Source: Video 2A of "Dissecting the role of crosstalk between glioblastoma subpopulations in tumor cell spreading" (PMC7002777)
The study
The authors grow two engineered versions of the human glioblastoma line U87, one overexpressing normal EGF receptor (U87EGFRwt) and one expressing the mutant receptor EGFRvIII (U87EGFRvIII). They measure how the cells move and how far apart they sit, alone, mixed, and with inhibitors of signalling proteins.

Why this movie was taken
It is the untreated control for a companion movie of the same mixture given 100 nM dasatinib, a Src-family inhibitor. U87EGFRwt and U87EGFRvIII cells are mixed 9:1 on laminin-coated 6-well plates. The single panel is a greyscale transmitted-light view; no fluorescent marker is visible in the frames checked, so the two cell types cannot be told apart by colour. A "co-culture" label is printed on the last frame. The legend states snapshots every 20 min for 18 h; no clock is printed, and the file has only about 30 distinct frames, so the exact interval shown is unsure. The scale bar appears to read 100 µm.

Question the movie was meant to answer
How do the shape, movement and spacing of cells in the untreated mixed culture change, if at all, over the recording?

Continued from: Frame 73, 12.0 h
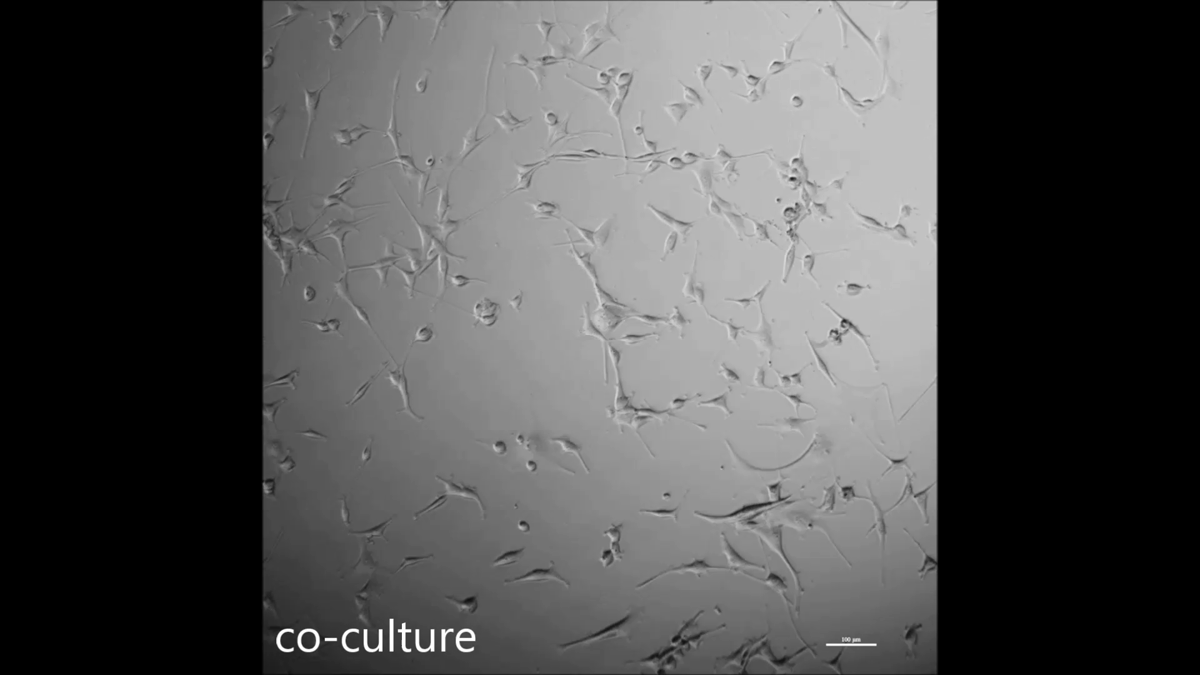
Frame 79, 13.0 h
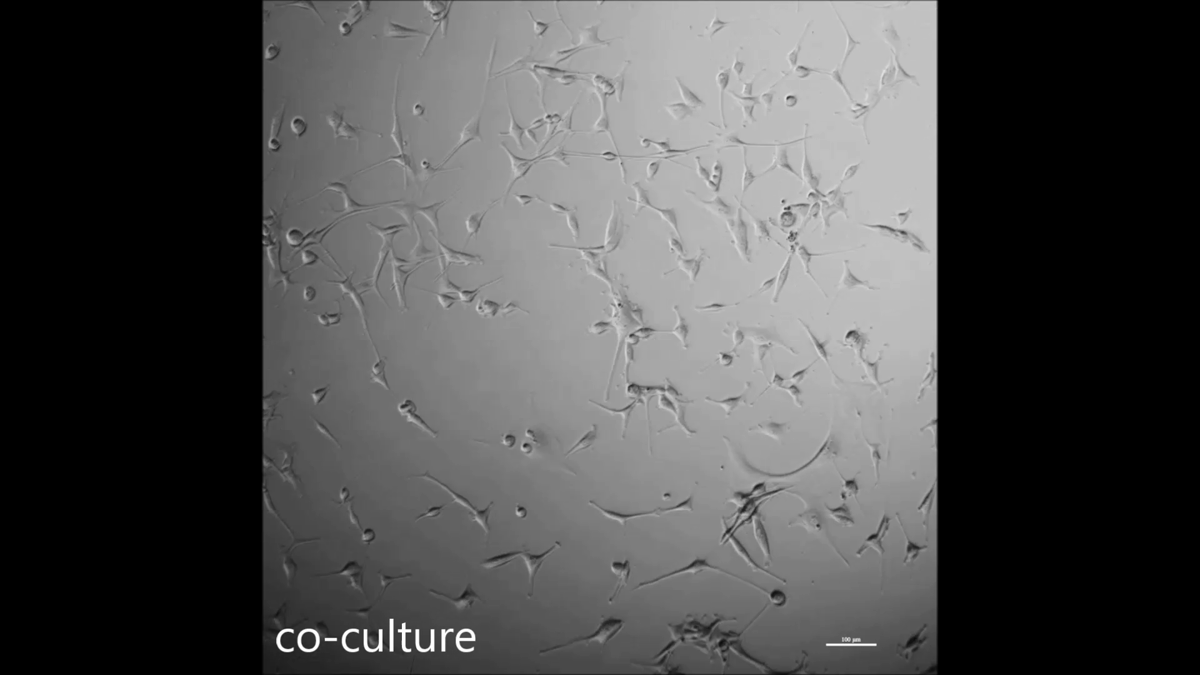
The cells are still rounding, linking and pulling apart. Below the lower-right bundle, a spread cell contracts into a smooth sphere still held by thin tethers. This fits mitotic rounding, with the tethers as retraction fibres, though detachment would look similar and no division is visible yet. To its upper left, two separate star-shaped cells join into one strand roughly 200 µm long, so contacts are also being built. The bundle's dark spindle swings steeper and neighbours pile across it, probably as actomyosin tension realigns them.

The string above the hub thins to a long thread as most of its cells disperse into separate shapes, and the curved upper-right chain becomes angular segments. On the left, cells draw out a new arching strand.

The arc above the bundle deepens and widens slightly, bowing toward the body of the large thin cell. In other adherent cells, a contractile edge held between two adhesions bows inward as a near-circular arc, because tension along the edge balances tension in the cell cortex (PMC8391736). The deepening therefore fits a contractile margin better than an advancing one, though nothing here reports myosin. Spacing stays patchy, without clear net dispersal.

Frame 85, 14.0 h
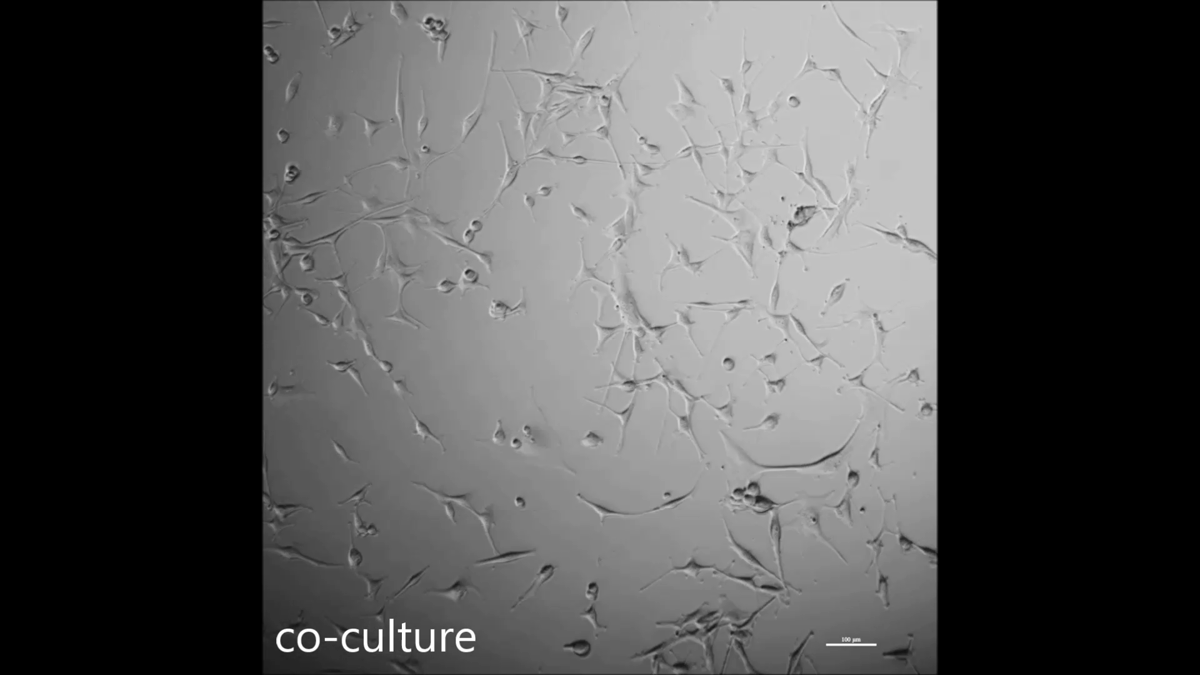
The cells are completing divisions while their network keeps being remodelled. The tethered sphere below the lower-right bundle splits into a round doublet, then lengthens into cells lying along the neighbouring strand. This supports the mitotic reading over detachment: cytokinesis is followed by integrin-based re-spreading, probably guided by retained retraction fibres. Left of the central hub, another cell rounds up and becomes a doublet, a second good candidate. Near the left edge, two large spheres are followed by tight clusters of three and about four bodies, so division is probably going on there too, with neighbouring round cells or multipolar division explaining the extra lobes.

In the bundle itself, crossed spindles give way to several rounded bodies beside one elongated cell; division, clumping or blebbing death could each explain that. Below the hub, cells extend a branched strand downward, while the long thread above it breaks into shorter links at its right. At lower left, two joined cells part, and one thickens at one end.

The arc lengthens and its edge darkens, perhaps as cell material gathers there, so the large thin cell still holds its margin under tension. Division and relinking offset local release, so spacing stays patchy.

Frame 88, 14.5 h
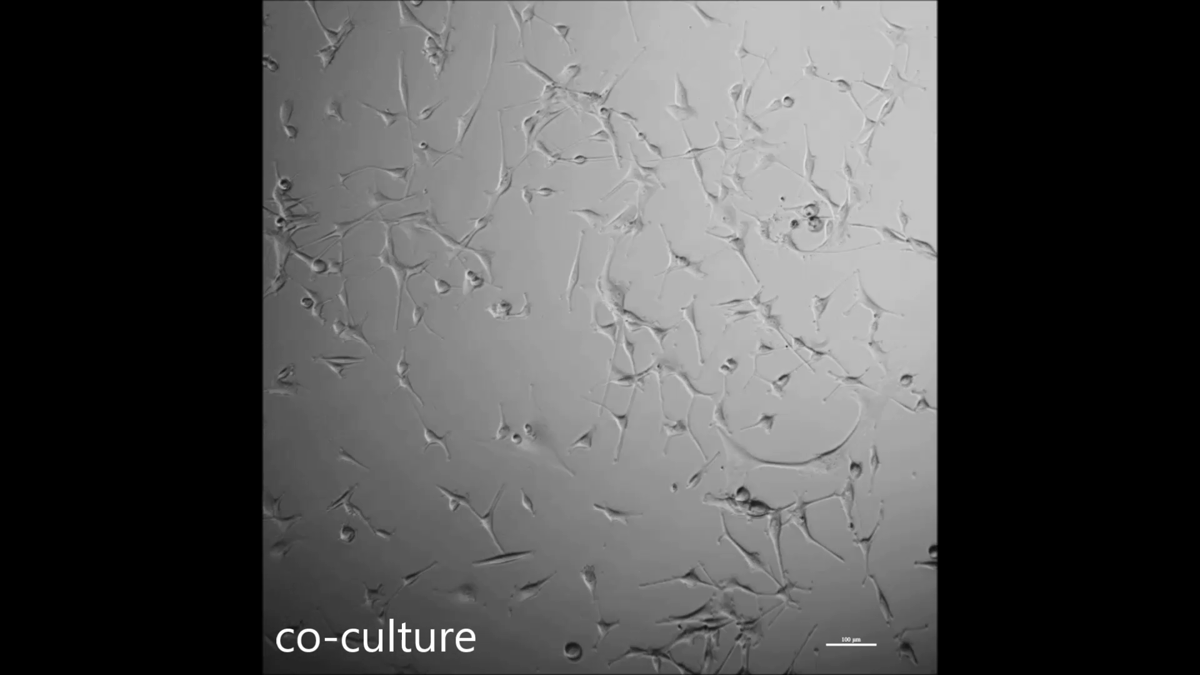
The cells are still dividing, while contractility and adhesion turnover rearrange their contacts. The isolated smooth sphere above the large arc is replaced in place by a tight doublet, a strong candidate for cytokinesis. Below the arc, the rounded bodies give way to one round cell beside elongated cells joined to a strand on the right. Re-spreading makes wholesale death there less likely, without proving division. Near the bottom, a tailed cell becomes a sphere, through mitotic rounding or detachment.

The smaller curved cell left of the bundle is replaced by a short spindle, probably because an end lost adhesion and actomyosin pulled it in. By contrast, the large arc persists and its right end steepens. The thin, granular sheet outside its concave edge suggests a broad cell with a contractile margin held between adhesions.

The granular clump opens into several round bodies, so its earlier compaction was not clearance. The left-hand string separates as the cells above the large arc regroup, leaving spacing patchy.

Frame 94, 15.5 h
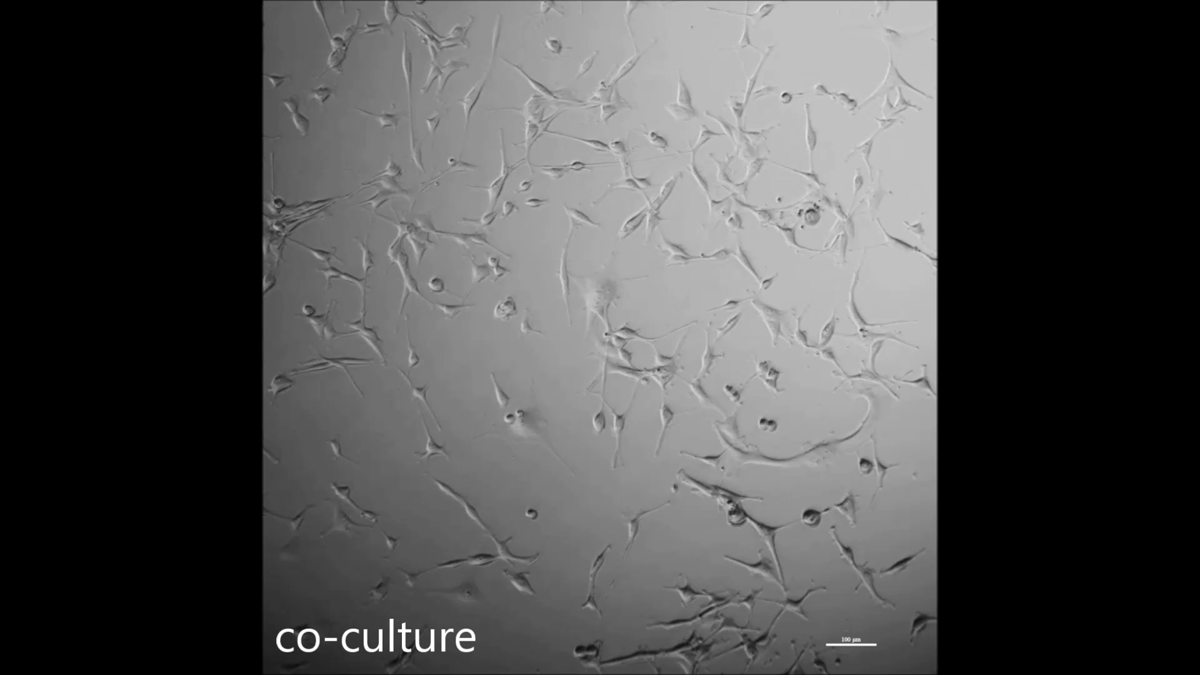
The cells are dividing at several sites, and one sequence is now unusually clear. In the bare area above the large arc, an isolated star-shaped cell pulls in its arms, becomes a smooth sphere and then a tight doublet in place, as expected for mitotic rounding and cytokinesis. The sphere near the bottom also becomes a doublet, favouring mitosis over the detachment alternative. Below the arc, a branched cell withdraws its long process and rounds up while still tethered to neighbours, probably entering mitosis. The earlier doublet above the arc, or its likely successor, remains compact, so re-spreading is not shown.

The central hub loses its upper arm as a broad, granular sheet spreads at its edge, perhaps as adhesion loss there frees cells to protrude. The arc becomes shallower and wavier and its right end hooks inward, which suggests less even tension along the margin. At the left edge, cells align into a long bundle. The granular clump compacts again, so its changes are reversible. Spacing stays patchy.

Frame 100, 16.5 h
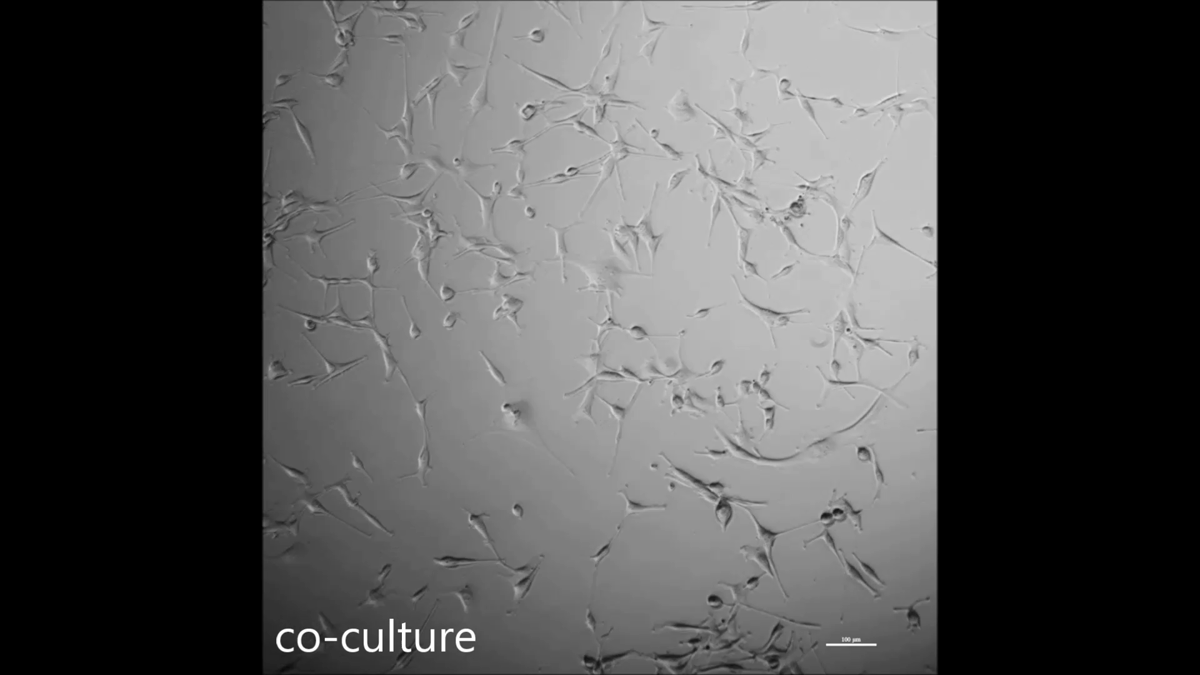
The cells are completing divisions and re-spreading, so recently rounded cells are rejoining the network. The tethered sphere below the large arc becomes a tight doublet and stays one, still held by its thin tether, supporting the earlier mitotic reading. The isolated doublet above the arc loses its round outline and lengthens, and the rounded group beside it opens into cells with short arms that come into contact with it. This supplies the re-spreading missing earlier, probably through renewed integrin adhesion and Rac-driven protrusion. The round body in the bundle becomes teardrop-shaped, while a new dark sphere near the bottom could be entering mitosis or detaching.

The arc's hooked right end opens into a smoother sweep toward neighbouring cells, so its slack was temporary; tension along that margin may have evened out. In the upper centre, cells gather into two star-shaped groups, while those on the left link into a ladder and the left-edge bundle loosens. Spacing stays patchy, without clear net dispersal.

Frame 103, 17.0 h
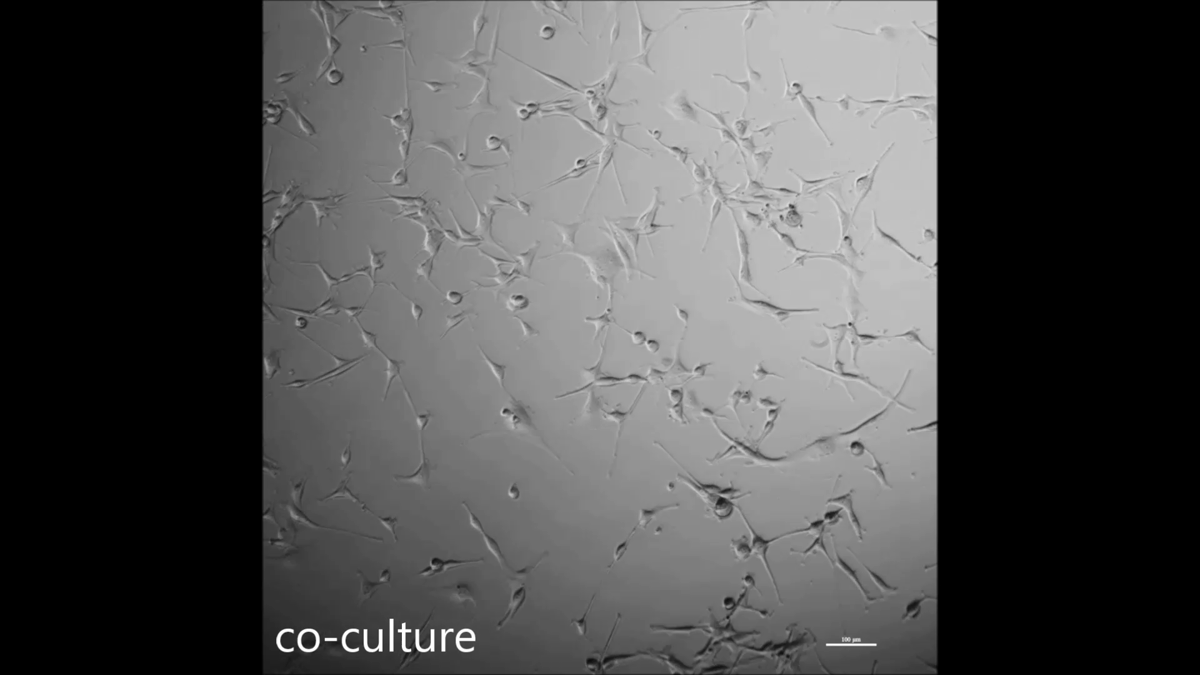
The cells are still cycling between mitotic rounding and re-spreading, and divided cells are rejoining strands. Just above the central strand, an oval cell tethered by a thin process is replaced by two adjoining spheres, a strong candidate for cytokinesis. The dark doublet below the large arc has flattened and lengthened along its strand, the daughter re-spreading that was missing there, probably through renewed integrin adhesion.

Nearby, the bundle's teardrop cell pulls in its tail and becomes a larger sphere, so that shape was not lasting re-spreading; mitotic entry is likely but unproven. A broad cell below it contracts into a ragged ball, which fits rounding or blebbing death equally well.

Contacts also turn over: the left-hand ladder loses its closed rungs and two lower-left cells part, while the spindle above the large flat cell reaches it with a process. The arc persists. Local gains and losses leave spacing patchy, without clear net dispersal.

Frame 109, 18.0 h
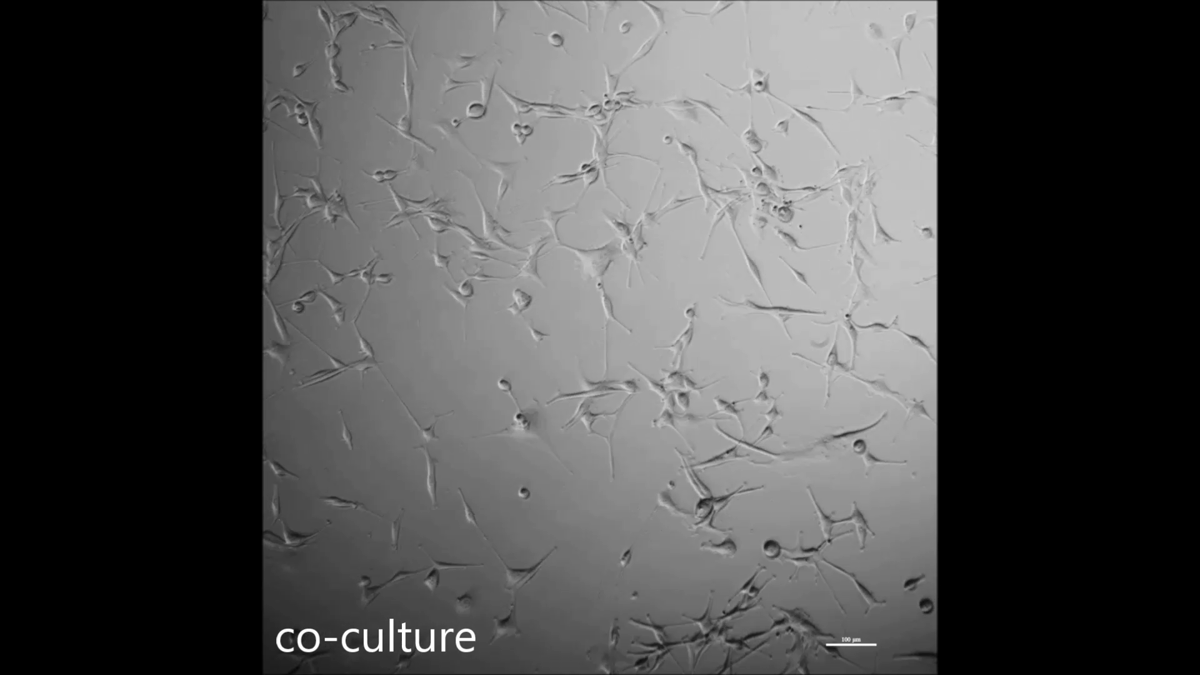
The cells are still dividing and re-spreading as the recording ends. At upper left, a round cell becomes a tight doublet almost in place, a strong division candidate. Farther right, another sphere gives way to a three-lobed cluster, through tripolar mitosis, blebbing or a neighbour joining a doublet. The two spheres above the central strand are gone and cells there are more crowded, so the daughters probably spread and joined it.

The ragged ball below the bundle flattens, then an elongated cell lies apart, weakening the death reading. Its star-shaped neighbour apparently rounds into a smooth sphere on a strand, while the bundle's larger sphere regains arms without visible division. The large arc loses its right-hand contact and that end straightens, as expected when adhesion fails under tension.

Overall, the untreated cells attached, elongated and kept exchanging contacts. They came to cover about 38% of the field, roughly double the start, and bare gaps narrowed, but cover stopped rising by about 15 h. Cells stayed unevenly spaced, neither spreading to uniform distances nor collapsing into clusters. The unlabelled mixture precludes assigning this behaviour to either receptor.

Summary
U87 cells grip laminin through integrins, extend actin-driven protrusions and contract. In related work, EGFRvIII cells act on EGFRwt neighbours through IL-6, HGF and Src, making them faster and more persistent (PMC12921552). From 0 to 1.5 h, many round cells flattened and polarised, and some contacts opened. The 2.0 h picture is a misplaced copy of the 7.5 h one, then some pictures are missing or black. Very thin flat cells, a clump and stuck specks show that the field is the same throughout. By 3.0 h most cells were spindles or stars in strings and hubs. From then on they repeatedly broke and rebuilt contacts: the central hub parted by 7.5 h and rejoined by 12 h, and the lower-right bundle came apart between about 9 and 14 h. Probably contractility outpaced adhesion at some sites while protrusion made new links elsewhere. Rounding, doublets and re-spreading became frequent from about 7 h, with the best sequences at 9.5–17 h, so division probably added cells. Times are nominal: one picture is held from 3 to almost 6 h, although the next differs by only one ordinary step.

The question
Partly answered. Shape clearly changed: mixed round and spread cells became mostly elongated, branched cells by 3 h, and this persisted to 18 h alongside dividing round cells. The cells were motile throughout, but lost and held pictures prevent speed measurements. Spacing changed too. Cell-covered area rose from about 18% of the field to 24% at 1.5 h, 29% at 3 h and 38% by about 15 h, then levelled off. The mean distance from a point in the field to the nearest cell fell from about 30 to 13 µm. Unevenness between regions fell until 3 h (coefficient of variation 0.61 to 0.45) and then stayed near that level. So the cells filled gaps without reaching uniform spacing; spreading, movement and division could all contribute, and distances between individual cells were not measured. Measured the same way, the dasatinib movie kept roughly constant cover while unevenness rose (0.59 to 0.74), as cells gathered into compact clusters. This fits Src-family activity opposing clustering, but it is one field each and the treated field began already clumped. The movie cannot assign behaviour to either receptor; that needs labelled cells.

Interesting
1. A curved margin roughly 300 µm across formed at about 11 h, persisted to about 17 h, then straightened as one end released. It ended beside the granular centre of a very large thin cell present from the first frame, so it is probably that cell's contractile edge; in other cells such edges bow inward under tension (PMC8391736). Fairly sure of the cell, less sure of the mechanism; a neighbour may form part of the arc. Test with membrane and F-actin labels, laser cutting and blebbistatin.

2. A large, flat cell left of centre can be followed from rounded at 0 h, through spreading by 1 h, to 18 h, within about 50 µm of one spot while its neighbours moved. It may be a polyploid or senescent cell acting as a fixed contact site. Persistence is fairly certain, identity is not. Test with DNA content, senescence staining and tracking.

3. The clump at upper right was present from the start as dark round bodies, became granular by 6 h, then opened and compacted repeatedly while cells kept touching it. It may be dying cells that attract neighbours or resist clearance, or a site where cells simply collide. Low confidence. Test with annexin V, a pH-sensitive uptake dye, and comparison of approach rates with those toward inert beads.

